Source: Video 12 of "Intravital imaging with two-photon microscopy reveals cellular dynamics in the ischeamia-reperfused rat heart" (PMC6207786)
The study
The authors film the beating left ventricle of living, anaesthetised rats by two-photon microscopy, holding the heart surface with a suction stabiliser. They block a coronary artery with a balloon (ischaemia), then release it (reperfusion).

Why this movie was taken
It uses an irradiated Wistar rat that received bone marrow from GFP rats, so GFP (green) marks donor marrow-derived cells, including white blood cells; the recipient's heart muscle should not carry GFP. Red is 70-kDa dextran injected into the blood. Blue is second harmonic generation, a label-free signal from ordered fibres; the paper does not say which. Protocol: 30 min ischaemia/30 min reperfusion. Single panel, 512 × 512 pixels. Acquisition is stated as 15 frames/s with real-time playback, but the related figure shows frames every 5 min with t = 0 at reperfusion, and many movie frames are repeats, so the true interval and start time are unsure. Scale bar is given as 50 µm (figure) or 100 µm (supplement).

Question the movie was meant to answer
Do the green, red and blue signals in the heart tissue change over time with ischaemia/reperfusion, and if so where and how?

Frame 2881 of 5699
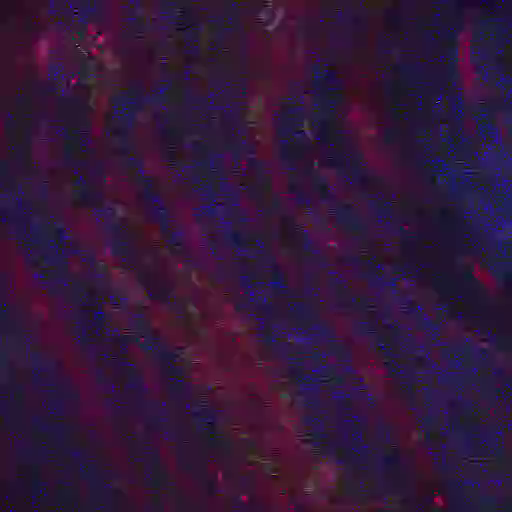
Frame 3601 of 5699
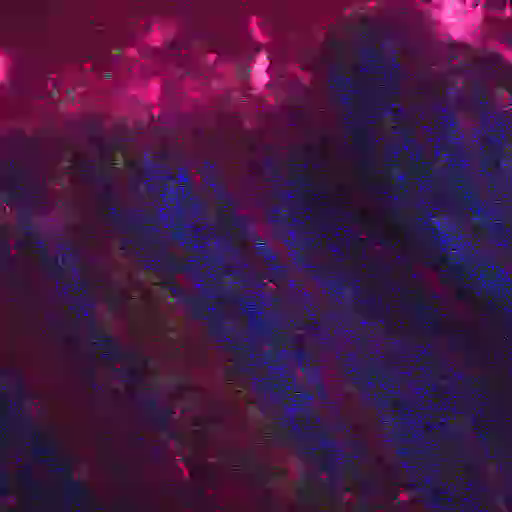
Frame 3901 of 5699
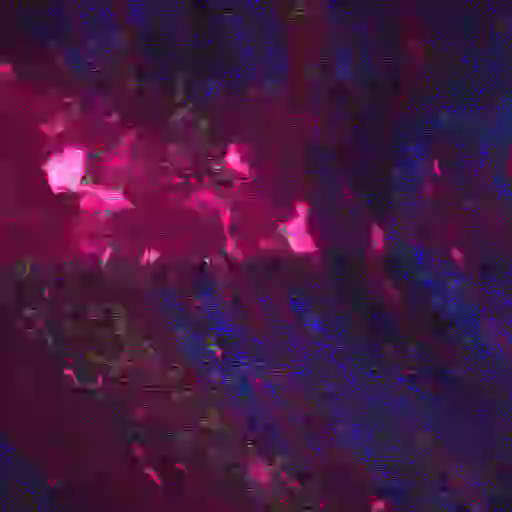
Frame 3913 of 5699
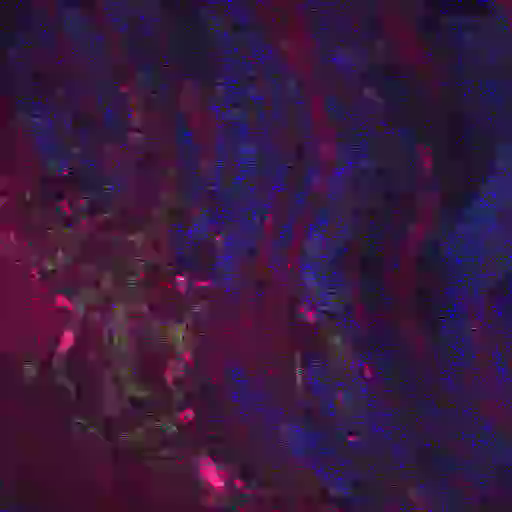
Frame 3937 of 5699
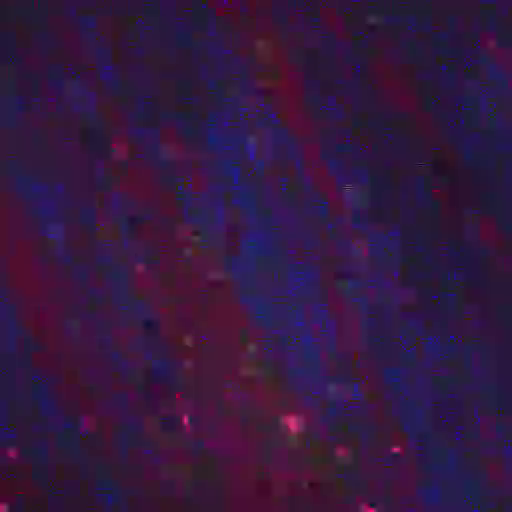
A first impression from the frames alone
A plasma-like layer visits more often and covers more of the muscle, without becoming brighter. Seen: absent in early views, then brief visits (2926, 3413, 3601, 3738), bands (3901, 4388) and finally a full-width band over about half the view (5526). The interior stays even and fibre-free, and similar capillaries return between visits. Inference: beating and breathing explain each visit but not the growth. Possible causes are leaked plasma or surface fluid collecting under the stabiliser, a swelling wall, slow focal drift, or a larger stroke as a stunned wall recovers contraction. The last would make compartment area an accidental readout of contractile recovery.

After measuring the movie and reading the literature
Growing dye patch: heart movement sliced by scanning
In one movie, a bright dye-filled area really does appear more often and covers more of the heart muscle, but its band shape probably comes from scanning a moving heart line by line, and why it grows could not be tested.

What could not be tested comes first: there is no depth stack, ECG, sham heart or rinse, so the cause of the growth stays open. The evidence is one movie of one rat.

The observation is correct. A dextran-bright, fibre-free region is absent from 150 of 150 sampled frames between 1200 and 2699 and present in 140 of 300 from frame 2700, rising to 70% per bin and at most 60% of the view, while its interior red falls slightly, from 108 to 100.

Its shape is partly made by the microscope. Images are built line by line, so rows are time. Of 122 larger visits, 63 begin and end within one frame, none fills the frame height, and no frame holds two. The lower edge usually lies near the scan rows (75 of 93). The upper edge is slanted, about 21 degrees, and only 54% of total edge length is row-facing, so anatomy or tilt also contributes. At the stated 15 frames/s the bands last about 18 ms at first and 34 ms late; breathing at 50 per minute is too slow for that. I infer that part of each heartbeat carries the focal plane into a dextran-filled space, likely surface fluid, though a large vessel is not excluded. Area is therefore not pool size.

Why visits grow is unsettled. Recovering contraction gets no positive support: sideways spread of trackable muscle falls in x, 33 to 17 px, and is flat in y. But untracked strips are so many that the share of large displacements could be 0.38-0.64 early and 0.12-0.57 late, so a larger stroke is not excluded. The resting view shifts 80 px and decorrelates, and axial heart motion elsewhere is only about 4 µm, so a small depth offset would suffice. Against simple drift, the shift is leftward and fluid enters from the left, so sideways movement alone should reduce coverage. Focus creep, swelling and thickening fluid cannot be separated.

None of 4 other movies shows such visits, but they do not test growth.

The paper shows the patch in 4 of 7 panels of Fig. 4f without comment and concedes missing depth information and scan distortion. One modest point: late downward spikes in the leukocyte graph, Fig. 4g, may be these visits, because green falls with region size in 5 of 5 bins from frame 4200 (r about -0.9); earlier bins are inconsistent.

Verdict: a real observation whose outline is largely scan geometry of a known kind, with an untested cause of growth. It should not be used as a readout of contraction or leak.

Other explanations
Growth rivals:
1. Larger stroke as a stunned wall recovers, 0.2. For: Fig. 4b shows amplitude recovery after 5 min ischaemia in another protocol. Against: spread in x of trackable muscle falls and y is flat. Worst-case bounds overlap (0.38-0.64 early, 0.12-0.57 late) and axial stroke is unmeasured, so it is not excluded.
2. Leaked plasma thickening under the window, 0.25 (one form of offset change). For: background muscle red rises about 38 to 50 and the paper reports leak after ischaemia/reperfusion. Against: most of that red rise (38 to about 46) precedes the visits, and fluid red falls; flat brightness does not exclude thickening. Surgical blood is an alternative source.

Identity rival:
3. A large epicardial vessel swinging into view, 0.3. For: smooth dextran interior; an early in-field vessel has similar red, about 92; compression could hide red-cell streaks. Against: more than half the view at its largest, no wall of constant outline.

Artefact rival:
4. Editing, compression or display, 0.03. Against: left bias in 116 of 122 visits, sharp edge bodies, same patch in Fig. 4f.

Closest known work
Nearest: PMC6079295 (Jones 2018, opened at passages). Same: beating heart, two-photon, 70-kDa dextran; in-plane motion about 32 µm, out-of-plane about 4 µm with heartbeat and 9.5 µm with breathing, and vascular signal in single planes following out-of-plane motion. Different: mouse, glued window, no growing fluid compartment in the passages read.
PMC6901937 (opened at passages): raster 'tearing' artefacts in cardiac imaging; no fluid compartment in those passages.
PMC4428079 (opened at passages): residual axial motion always remains and prevents imaging the same plane across phases.
PMC6207786 (source, opened): patch visible in Fig. 4f, unremarked.
PMC7187339, PMC7010807, PMC11367956, PMC6803816: search results only, not opened.
Left as new: the count of growing visits in this one movie, and the inferred link to the Fig. 4g spikes. Four searches found no use of such area as a readout; that is a limited search.

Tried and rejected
First strip registration had poor correlation and was discarded; a second returned nothing. A lighter version with a shift control worked, except for frames 1700-2300, which are not used. Reading visit phase from left-fluid, right-clean strips gave only 2-5 strips per epoch. The claim that in-plane stroke falls was withdrawn after the worst-case bound. Aligning movie frames to minutes through Fig. 4g was ambiguous. Heart rate in Video 12 could not be obtained from frames 10 apart.

